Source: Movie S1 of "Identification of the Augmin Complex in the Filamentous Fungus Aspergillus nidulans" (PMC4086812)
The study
Augmin is a protein complex that, in animals and plants, recruits the microtubule nucleator γ-tubulin to spindle microtubules. Fungi nucleate microtubules from the spindle pole body (SPB), their equivalent of the centrosome. The authors study an A. nidulans gene resembling one augmin subunit, Aug6, using tagged proteins, biochemistry and gene deletion.

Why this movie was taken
To follow Aug6 in a living cell next to a known SPB component. Both genes are tagged at their own loci, with no other treatment. Left panel: Aug6-GFP (grey). Middle: γ-tubulin-mCherry (grey), a marker of the SPB. Right: merge, Aug6-GFP green and γ-tubulin-mCherry magenta. Spinning-disc confocal, 24°C, minimal medium; one frame every 20 s, with the printed clock running from 0 to 900 s (46 frames). The cell is filmed through mitosis. Probably a single focal plane (not stated for this movie), so spots may drift out of focus. Scale bar (black, bottom right) 2 µm.

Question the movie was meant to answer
Where is Aug6-GFP in the cell over time, does its distribution change, and how does it relate to γ-tubulin?

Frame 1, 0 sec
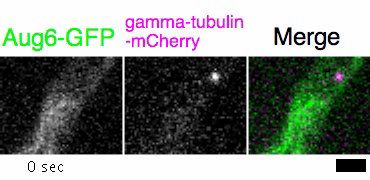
This is a stretch of an *A. nidulans* hypha, whose nuclei share one cytoplasm. Each nucleus carries a spindle pole body (SPB) embedded in its envelope, where γ-tubulin complexes nucleate microtubules. From other work, interphase SPBs mainly supply cytoplasmic microtubules; at mitotic entry the nuclear pores partly disassemble, tubulin enters the nucleus, and the duplicated SPBs separate to build a spindle inside a largely persisting envelope. Animal and plant augmin brings γ-tubulin to the sides of existing spindle microtubules, multiplying them away from the poles. The movie asks whether fungal Aug6 does something similar, by showing whether it joins the spindle, the SPB or neither.

At time zero the cell looks to be in interphase, or at least not yet to have assembled a spindle. γ-Tubulin-mCherry marks a single compact SPB; a duplicated but unseparated pair would look the same at this resolution. Aug6-GFP is spread diffusely along the hypha, with no focus at the SPB and no spindle-like bar. Aug6 is therefore expressed but not detectably concentrated at the γ-tubulin site. The dimmer Aug6 zone beside the SPB could be a nucleus that excludes the protein, but without a nuclear marker that is a guess, since a thinner or out-of-focus region would also look dim.

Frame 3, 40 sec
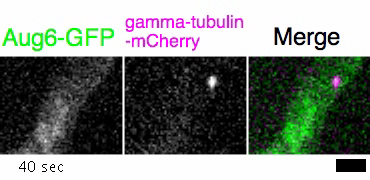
The cell still shows no spindle, and Aug6 stays dispersed in the hypha. The γ-tubulin-marked SPB has shifted about 0.4 µm, and the dim Aug6 zone beside it seems to reach a little further in the same general direction. That would fit a nucleus moving with its attached SPB and displacing Aug6-rich cytoplasm, since *A. nidulans* nuclei are known to be moved by microtubules and dynein, but drift of the cell or focus could look similar.

By 40 s the γ-tubulin spot is slightly elongated. This could be a duplicated SPB pair beginning to part or tilting into view, but movement during the exposure could also stretch it, and two poles are not resolved. Only continued lengthening or splitting would show spindle assembly. Aug6 forms no distinct focus at this SPB, so there is still no sign of its recruitment to the γ-tubulin site.

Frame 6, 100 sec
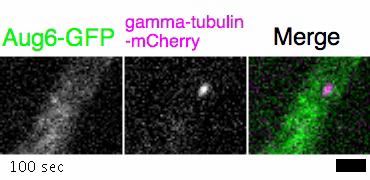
The cell still has no resolved spindle, and its SPB is mainly changing position. The γ-tubulin-marked SPB moves about 0.8 µm back along the hypha, toward the Aug6-richer cytoplasm. It creeps at first and covers most of that distance in the last 20 s. A slow phase followed by a quick step would suit intermittent pulling on the SPB by cytoplasmic microtubules and dynein, carrying the nucleus along, though forces and nucleus are not visible here.

The elongation at 40 s did not progress: the SPB signal became rounder by 60–80 s, so that stretch was not the start of a lasting separation. At 100 s it is elongated again, now roughly along its path, which could be motion blur or a tilting, unseparated pair.

Aug6 remains dispersed, with no lasting focus at the SPB. The uneven Aug6 distribution has a less distinct boundary, so the earlier guess of a moving nucleus that excludes it gains no clear support.

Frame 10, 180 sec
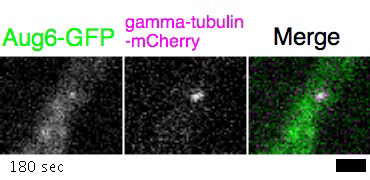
The SPB may be entering mitosis: Aug6 is accumulating at the γ-tubulin site, forming its first distinct focus there at 180 s, while most of it remains dispersed in the hypha. The build-up appears gradual. At 120–160 s no single frame is convincing, but taken together they show a weak Aug6 excess at the SPB, greater than in the frames before. At 180 s the small Aug6 spot overlaps γ-tubulin, slightly toward one end. Bleed-through is an unlikely explanation, because γ-tubulin was brighter in earlier frames with much less Aug6. Still, the distinct spot is one frame old, and an isolated Aug6 speck away from the SPB at 100 s was similarly bright, so recruitment needs to persist to be convincing.

The γ-tubulin signal has stayed elongated since 100 s, changing orientation as the SPB moved another 0.6–0.7 µm along the hypha. That persistence makes motion blur at 100 s less likely and favours a duplicated pair, perhaps starting to separate into a very short spindle. Two poles are still not cleanly resolved. The dimmer γ-tubulin at 180 s could reflect focus drift or bleaching rather than loss from the SPB.

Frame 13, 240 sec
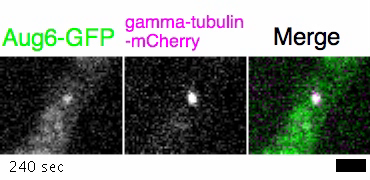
Aug6 is now persistently concentrated at the SPB: its focus overlaps γ-tubulin in every frame from 180 to 240 s and is clearest at the end. That strengthens the case for recruitment, most likely as the cell enters mitosis, when the nuclear pores partly open and proteins such as tubulin gain access to the nucleus. Most Aug6 still lies dispersed in the hypha, so only a small share has been recruited.

γ-Tubulin becomes brighter and more compact, which argues against bleaching as the cause of its dimness at 180 s. The SPB may be gaining γ-tubulin, or simply have returned to focus, which would also sharpen Aug6.

The SPB drifts only about 0.4 µm. Its γ-tubulin rounds up by 200 s, then is slightly elongated at 240 s along a different axis, so the earlier elongation was not progressive separation. At 240 s, γ-tubulin extends slightly past Aug6 at both ends, which might hint at Aug6 between two close poles, but this is at the resolution limit.

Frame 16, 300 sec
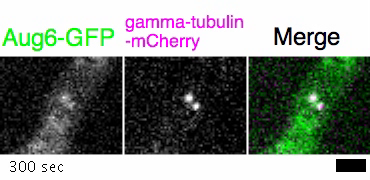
The cell is now in mitosis: its duplicated SPBs have separated to form the two poles of a short spindle. γ-Tubulin changes from one elongated focus to two joined foci at 260 s, then two clearly resolved poles, about 0.5 µm apart at 260 s and 0.75 µm at 300 s. This steady separation, roughly across the hypha, suggests pole-to-pole microtubules being pushed apart, probably by kinesin-5 (BimC), though neither is labelled. It also supports the close-pole reading at 240 s.

Aug6 spreads along the same axis as the poles part. It forms a short streak at 260–280 s and two weak, unequal foci at 300 s. The fainter focus sits slightly inward of its γ-tubulin pole, hinting that some Aug6 lies on the spindle, but pole-bound Aug6 blurred by the optics, or a small offset between channels, could look similar. Most Aug6 remains dispersed, and a longer spindle should separate the two possibilities.

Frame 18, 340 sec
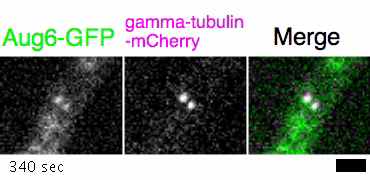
The short spindle holds its length while turning: its two γ-tubulin poles stay about 0.7–0.8 µm apart, so the separation seen up to 300 s has paused. That could be the start of a metaphase-like balance between outward sliding and inward forces, although tilt out of the focal plane could hide slight lengthening. The spindle swings by roughly 25–30° at 320 s, then back across the hypha by 340 s while shifting about 0.35 µm sideways. Uneven pulling by astral microtubules would explain this, but cytoplasmic flow could too.

Aug6 follows both poles through the swing and forms two foci about as far apart as the γ-tubulin foci, with no clear bar between them. At 340 s both Aug6 foci are displaced slightly in the same direction, not toward each other, so the inward offset at 300 s was probably channel misalignment or motion between exposures. Pole association is now better supported than spindle binding. Which Aug6 focus is brighter alternates, so the inequality probably does not reflect a lasting difference between poles.

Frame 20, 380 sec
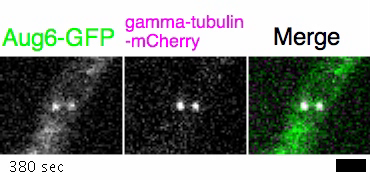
The mitotic spindle is lengthening again: its γ-tubulin-marked poles move from about 0.7 µm apart at 340 s to 0.8 at 360 s and just over 1 µm at 380 s. The earlier pause was therefore brief, and may have been partly tilt rather than a metaphase balance. Kinesin-5-type sliding probably drives the extension, though levelling of a tilted spindle could add to it. At this length, nothing yet marks anaphase.

The spindle also turns about 40° in one direction, from across the hypha to an oblique position. Astral pulling or confinement by the hyphal wall could favour this, but neither is visible.

Aug6 stays with both poles. One focus fades at 360 s while its γ-tubulin remains bright, then recovers by 380 s, more like flicker or noise than loss. Both foci now coincide with γ-tubulin, so the 340 s offset was transient. Aug6 between the poles is no clearer than the surrounding haze, so pole association remains the best-supported reading.

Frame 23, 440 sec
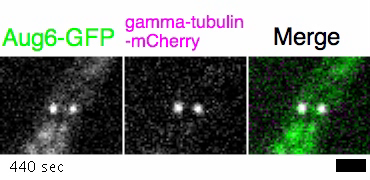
The spindle is still elongating, but more slowly. Its γ-tubulin-marked poles move from just over 1 µm apart to about 1.25 µm by 400 s, then reach only 1.3–1.35 µm by 440 s. The slowing could reflect outward kinesin-5-type sliding approaching a balance with inward motors and chromosome attachments, though tilt out of focus could hide some lengthening. No rapid, sustained pole separation indicates anaphase B yet. The spindle rocks by only about 10° and remains oblique in the hypha.

Aug6 dims at both poles at 400 s while γ-tubulin stays bright, then recovers, and by 440 s both foci are compact and prominent. This dip in both foci looks more like focus difference or motion between exposures than lasting release. The wider gap makes the spindle test more informative: Aug6 still forms no continuous bar between the poles, and the midzone is no brighter than nearby haze. Aug6 is therefore concentrated at the SPBs, although weak spindle binding could remain below detection. Much of it stays dispersed in the hypha.

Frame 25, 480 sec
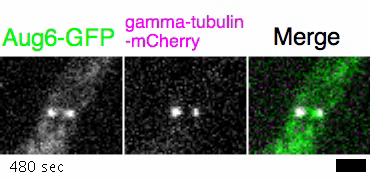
The spindle has stopped lengthening for now: its γ-tubulin-marked poles stay about 1.3–1.35 µm apart from 440 to 480 s and keep almost the same orientation, while the whole spindle shifts about 0.3 µm. This plateau fits outward sliding balanced by inward motors and chromosome attachments, as in metaphase, but chromosomes are unlabelled and 40 s is short. There is still no sign of anaphase B.

Aug6 now gives its best hint of spindle association. A faint Aug6 signal appears between the poles at 460 s, and by 480 s one Aug6 focus extends inward past its γ-tubulin, while the opposite pole still overlaps well. A uniform channel offset would displace both, so some Aug6 may occupy spindle microtubules near that pole. However, γ-tubulin there is also smaller and dimmer, so local movement between exposures, tilt or noise remains possible. Aug6 is still strongest at the SPBs, and the spindle signal must persist to be convincing.

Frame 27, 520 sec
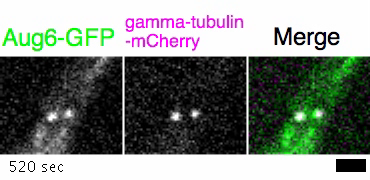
The spindle is holding its length: its γ-tubulin-marked poles remain about 1.3 µm apart, extending the plateau to roughly 80 s. That makes a metaphase-like balance of outward and inward forces more convincing than it was at 480 s, with still no anaphase B, although the stage cannot be fixed without labelled chromosomes. The spindle is not fixed in place, turning by about 10° and shifting roughly 0.2 µm, which could come from astral forces or cytoplasmic flow.

γ-Tubulin at the weaker pole recovers to a compact focus by 500 s, so its dimming at 480 s was transient rather than a loss of nucleation complexes. Aug6's inward extension at that pole largely disappears at 500 s, then returns at 520 s, while Aug6 also reaches inward from the opposite pole in both frames. γ-Tubulin shows no matching extension. Extension toward the spindle from both ends cannot come from one uniform channel offset, so it favours a little Aug6 on spindle microtubules near the poles, although part of the contrast at the second pole could come from dimmer cytoplasm outside it. The midzone stays close to haze and does not yet form a continuous bar, so SPB association remains the firm result.

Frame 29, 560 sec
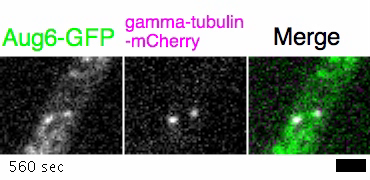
The spindle now gives the clearest evidence so far that Aug6 binds along it as well as at its poles. At 540 s a thin, straight Aug6 bar joins the two SPBs, narrower and brighter than the surrounding haze. γ-Tubulin stays confined to the poles, so bleed-through cannot explain the bar. This strengthens the earlier hints of inward extension and weakens the SPB-only reading: Aug6 probably sits on spindle microtubules, which are unlabelled here. Any γ-tubulin it might recruit there is below detection.

By 560 s the bar has faded to weak signal between dimmer Aug6 foci. That could be brief occupancy, but also spindle microtubules leaving focus.

The poles remain about 1.3 µm apart until 540 s, then reach roughly 1.5 µm as the spindle turns by about 10°. This may end the plateau and begin anaphase B, but one step could also be tilt or motion between exposures, so continued lengthening is needed.

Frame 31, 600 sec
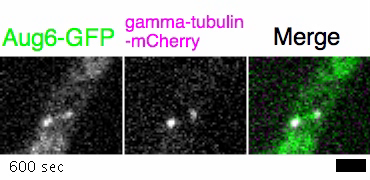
The spindle keeps the greater length it reached at 560 s but barely extends it: its γ-tubulin-marked poles stay about 1.5–1.6 µm apart, with almost unchanged orientation. The earlier step therefore looks like real lengthening or lasting levelling rather than a one-frame artefact, but it did not lead into the sustained pole separation expected of anaphase B. Forces on the spindle probably remain near balance, as in late metaphase, though the chromosomes are unlabelled.

Aug6 remains at both SPBs and again reaches inward from the pole with weaker γ-tubulin, at 580 s and more clearly at 600 s, when faint, patchy signal nearly links the foci. γ-Tubulin shows no matching bridge. This recurrence supports some Aug6 on spindle microtubules, although the bar is weaker than at 540 s. The weaker pole's γ-tubulin dims and elongates at 600 s, probably through movement or focus change.

Dispersed Aug6 is still abundant along the hypha but sparser around the spindle, possibly because the nucleus largely excludes it.

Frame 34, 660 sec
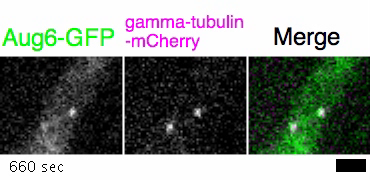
The spindle has begun its most sustained elongation so far, possibly the start of anaphase B. Its γ-tubulin-marked poles separate at every step, from about 1.6 µm at 600 s to 1.75, 1.95 and 2.1 µm, roughly 0.5 µm per minute. Sliding of overlapping midzone microtubules, perhaps with astral pulling, could drive this. Slow lengthening before anaphase or levelling of a tilted spindle could look similar, and chromosome separation cannot be checked. The spindle also turns slightly, about 5–7°, toward the hypha's long axis, after 640 s.

Aug6 becomes less concentrated on the spindle without clearly leaving it. The link between poles is not distinguishable from haze at 620 s, but at 640 and 660 s a weak, thin Aug6 line again follows the spindle axis without matching γ-tubulin. The focus at one SPB falls by about half at 640 s and stays low, though above the haze, at 660 s, while the other persists. γ-Tubulin at that pole dims by much less, so unequal Aug6 release is possible, though focus drift may contribute.

A faint Aug6 spot farther along the hypha at 620 s overlaps weak γ-tubulin and lies where Aug6 spots appeared at 560 and 580 s. It may be the SPB of a neighbouring nucleus that is also in mitosis, since nuclei in one *A. nidulans* cell normally cycle together (PMC4492595).

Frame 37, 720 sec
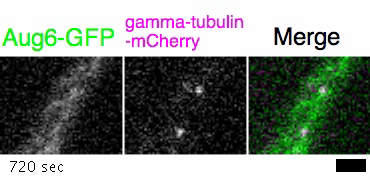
The spindle is elongating faster and is now probably in anaphase B: its γ-tubulin-marked poles separate from about 2.1 µm to 2.3, 2.8 and 3.05 µm, averaging roughly 1 µm per minute, twice the earlier rate. The stage stays provisional, because a wild-type cell with labelled tubulin in the same study held its spindle near 3 µm before a much faster elongation. Between 680 and 700 s the spindle also swings about 30°, bringing it nearly parallel to the hypha. One pole makes this swing alone, moving about 1.4 µm along the hypha while the other stays put; by 720 s both poles have moved 1.0–1.3 µm back the other way. Such uneven, reversing movement fits astral pulling, though cytoplasmic flow and confinement by the hyphal wall could contribute.

Aug6 returns strongly at 680 s, with foci at both poles and a thin bar between them that γ-tubulin does not share, so the dimming at 640–660 s was not lasting release. This second clear bar supports spindle binding. By 700 s no thin bar can be told from the haze, and by 720 s only weak Aug6 remains at the poles, while γ-tubulin stays distinct. Aug6 may be leaving at mitotic exit, but rotation out of focus could hide a thin bar.

The Aug6 spot farther along the hypha recurs at 680 s, again with weak γ-tubulin, which strengthens the neighbouring-SPB guess.

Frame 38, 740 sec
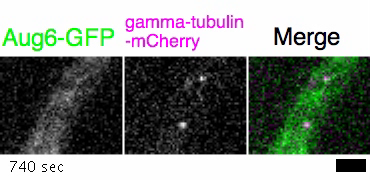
The spindle is still elongating, probably in anaphase B: its γ-tubulin-marked poles go from about 3.05 to 3.35 µm apart, close to the average pace of about 1 µm per minute since 660 s. The axis hardly turns. Both SPBs shift the same way along the hypha, by about 0.8 and 0.5 µm, with the pole in front moving farther, continuing the direction of travel at 720 s. A faint γ-tubulin haze beside that pole, perhaps a neighbouring nucleus's SPB out of focus, moves only about 0.3 µm, so the spindle was probably carried through the cytoplasm, by astral pulling or flow, rather than by stage drift.

Aug6 no longer forms foci clearly above the haze at either SPB, while γ-tubulin remains compact and bright at both. That strengthens the case for Aug6 release at mitotic exit over simple defocus of the poles. A broad, brighter Aug6 patch between the poles lacks the narrow shape of the earlier bar, so it is probably dispersed protein, though midzone binding cannot be excluded.

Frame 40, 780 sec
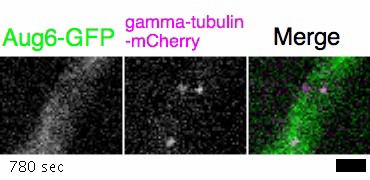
The spindle is still elongating, probably in anaphase B: its γ-tubulin-marked poles move from about 3.35 µm apart to 3.55 and then roughly 4.0 µm, again averaging about 1 µm per minute. Most of this comes after 760 s, when the whole spindle reverses its direction of travel. Both poles now shift back along the hypha, opposite to their movement at 740 s, and the pole that trailed then leads now, moving about 1.5 µm against about 1 µm for the other. A change in the balance of astral pulling on the two ends would explain the reversal, though cytoplasmic flow carrying a lengthening spindle would also fit.

At 780 s a third, dimmer γ-tubulin focus lies about 1.2 µm from the trailing pole. It may be a neighbouring nucleus's SPB coming into focus, perhaps the source of the 740 s haze. If it were instead this spindle's pole, the length would be nearer 3.7 µm.

Aug6 stays dispersed, with at most faint traces at the SPBs and no spindle bar. Its continued absence while γ-tubulin persists supports release at mitotic exit. Dimmer Aug6 zones near the poles could be daughter nuclei excluding it, but that is a guess.

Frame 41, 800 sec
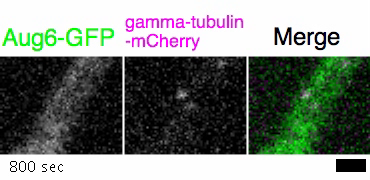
The spindle's γ-tubulin-marked poles can no longer be tracked with confidence, so whether anaphase B continued or ended between 780 and 800 s cannot be read. The leading SPB, last about 0.8 µm from the edge of view, is gone. At its previous speed it could simply have left the field, though it may have lost focus. Two γ-tubulin foci now lie about 1 µm apart near the trailing end, one bright and one dim, and a third, faint focus appears farther back along the hypha.

The simplest guess is that the close pair is the trailing pole, carried about 1.3 µm forward, plus the extra SPB seen at 780 s, with the faint focus belonging to another nucleus. Their brightness would then have swapped, and a backward jump of the whole spindle would also fit. Neighbouring nuclei sharing this cytoplasm, and often dividing nearly together, could supply the extra SPBs.

Aug6 forms no distinct focus at any of these SPBs and no bar between them; it remains dispersed, consistent with release at mitotic exit.

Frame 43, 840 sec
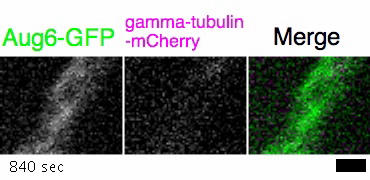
The cell is probably finishing mitosis, but its spindle can no longer be followed. At 820 s two weak γ-tubulin foci lie about 1.5 µm apart toward the trailing end of the hypha, and neither matches the bright focus of 800 s unless that SPB moved back more than 1 µm while dimming. In the same frame a diffuse γ-tubulin signal appears where the hypha leaves view at the leading end. It could be the lost leading SPB straddling the edge, or another nucleus's. By 840 s that signal is gone and only a γ-tubulin haze remains toward the trailing end. γ-Tubulin normally stays on SPBs through mitotic exit, so movement out of the field or focus, helped by bleaching, is likelier than SPB disassembly. Spindle length, and so the end of anaphase B, cannot be read.

Aug6 stays in the hypha without a distinct SPB focus or thin spindle bar. It gathers in a broad patch at 820 s, which is longer and farther back by 840 s, with no matching γ-tubulin. This is probably Aug6-rich cytoplasm. Beside it at 840 s, a dimmer, roughly oval zone is edged by brighter Aug6. It could be a daughter nucleus excluding the protein, though that needs a nuclear marker. With the SPBs lost, the absence of Aug6 foci now adds little to the case for release.

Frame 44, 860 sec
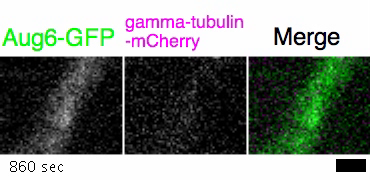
The cell's mitotic exit still cannot be followed, because no SPB is in view at 860 s. The γ-tubulin haze seen at 840 s near the trailing end has faded to a trace at the edge of view, leaving only weak, diffuse signal along the hypha. That is probably unassembled γ-tubulin in the cytoplasm or out-of-focus light. SPBs would be expected to keep γ-tubulin, so movement out of the plane or field remains the likeliest reason for their absence.

Aug6 remains dispersed in the hypha, so its loss from view at the SPBs does not reflect general loss of the protein. Its brighter patch persists in almost the same place, but is broad, grainy and without γ-tubulin poles, so it looks like Aug6-rich cytoplasm rather than a spindle. The oval, Aug6-poor zone of 840 s has largely filled in. A nucleus could have moved or left focus, but such a brief appearance weakens the daughter-nucleus guess.

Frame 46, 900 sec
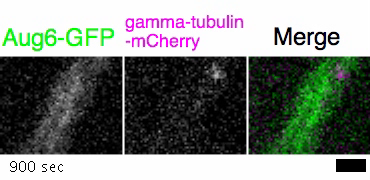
An SPB is back in view and lacks an Aug6 focus, which supports Aug6 release at mitotic exit. γ-Tubulin brightens at the edge of view near the trailing end at 880 s, then appears about 1 µm inside as a slightly irregular focus at 900 s. The trace at 860 s was therefore probably this SPB straddling the edge, so leaving the field is a better explanation for its earlier loss than leaving the focal plane. Microtubule-based pulling or cytoplasmic flow could have carried it inward. It may be a daughter nucleus's SPB or a neighbour's, and its partner is not visible, so the end of anaphase B stays unread.

Aug6 is spread more evenly along the hypha, its broad patch less distinct. Over the movie, Aug6 goes from dispersed, to SPBs and intermittently the spindle, to dispersed again. That fits a mitosis-specific association, but does not show that Aug6 recruits γ-tubulin.

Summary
*A. nidulans* nuclei share cytoplasm, and their SPBs use γ-tubulin to nucleate microtubules. At 0 s γ-tubulin marks one unresolved SPB while Aug6 is dispersed in the hypha. Aug6 builds up there weakly over 120–160 s and forms a distinct focus at 180 s, before the two poles begin to part at 260 s. The poles move apart to about 1.3 µm, where they hold from roughly 440 to 540 s, fitting a metaphase-like balance between outward sliding and opposing forces. Aug6 stays mainly at both poles, and a thin bar joins them at 540 and 680 s, with weaker signal along the axis at 600 and 640–660 s.

The spindle lengthens steadily from about 620 s, then at roughly 1 µm per minute to about 4 µm at 780 s. This is probably anaphase B, although chromosomes and microtubules are unlabelled. It swings toward the long axis of the hypha and, from 700 s, shuttles along it, reversing direction. By 740 s Aug6 is dispersed again while γ-tubulin remains at both poles. The pair cannot be tracked after 780 s, so the end of mitosis is unread. An SPB visible at 900 s has no Aug6 focus.

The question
The movie answers the localization question clearly for the SPB and partly for the spindle. Aug6 changes from dispersed (0 s) to concentrated at γ-tubulin-marked poles (distinct from 180 s; clear at 300 and 520 s), then back to dispersed (740 and 900 s). γ-Tubulin marks SPBs before, during and after this association, so the two overlap only for part of the cycle. Aug6 bars without matching γ-tubulin at 540 and 680 s support spindle binding, but their strength varies and may depend on focus. Another Aug6-GFP cell from the same study keeps a continuous bar for at least 60 s, so the binding is probably real. Much Aug6 stays dispersed throughout. One cell shows the association, not its function: whether Aug6 recruits γ-tubulin remains open.

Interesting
1. Aug6 begins to reach the SPB about 100 s or more before the poles begin to resolve, and leaves them while the spindle is still lengthening. Mitotic kinase activity or nuclear access might control binding. Late elongation may not need concentrated Aug6: in the same study's *aug6* deletion cell, a spindle still elongated from about 3 to more than 6 µm. I am fairly sure of the order, but not the cause. In another Aug6-GFP cell of the study, Aug6 left the poles but stayed along the spindle for a while, so late spindle-bound Aug6 could have been missed here. Test with z-stacks of many cells, a nuclear-pore or cyclin B marker, and Cdk1 inhibition.

2. The Aug6 bars lack detectable γ-tubulin. Aug6 might bind microtubules without it, or recruit too little to see. Confidence is moderate for the bars and low for either explanation. Test with labelled tubulin, more sensitive γ-tubulin imaging, and comparison of spindle γ-tubulin with and without the *aug6* gene.

3. An Aug6 spot recurs farther along the hypha at 560, 580, 620 and 680 s, twice with weak γ-tubulin. It may be a neighbouring nucleus's SPB in the same mitosis, since nuclei in one cell normally cycle together (PMC4492595). If so, Aug6 recruitment follows a signal shared through the cytoplasm. Confidence is low to moderate. Test with a wider field, z-stacks and a histone marker.

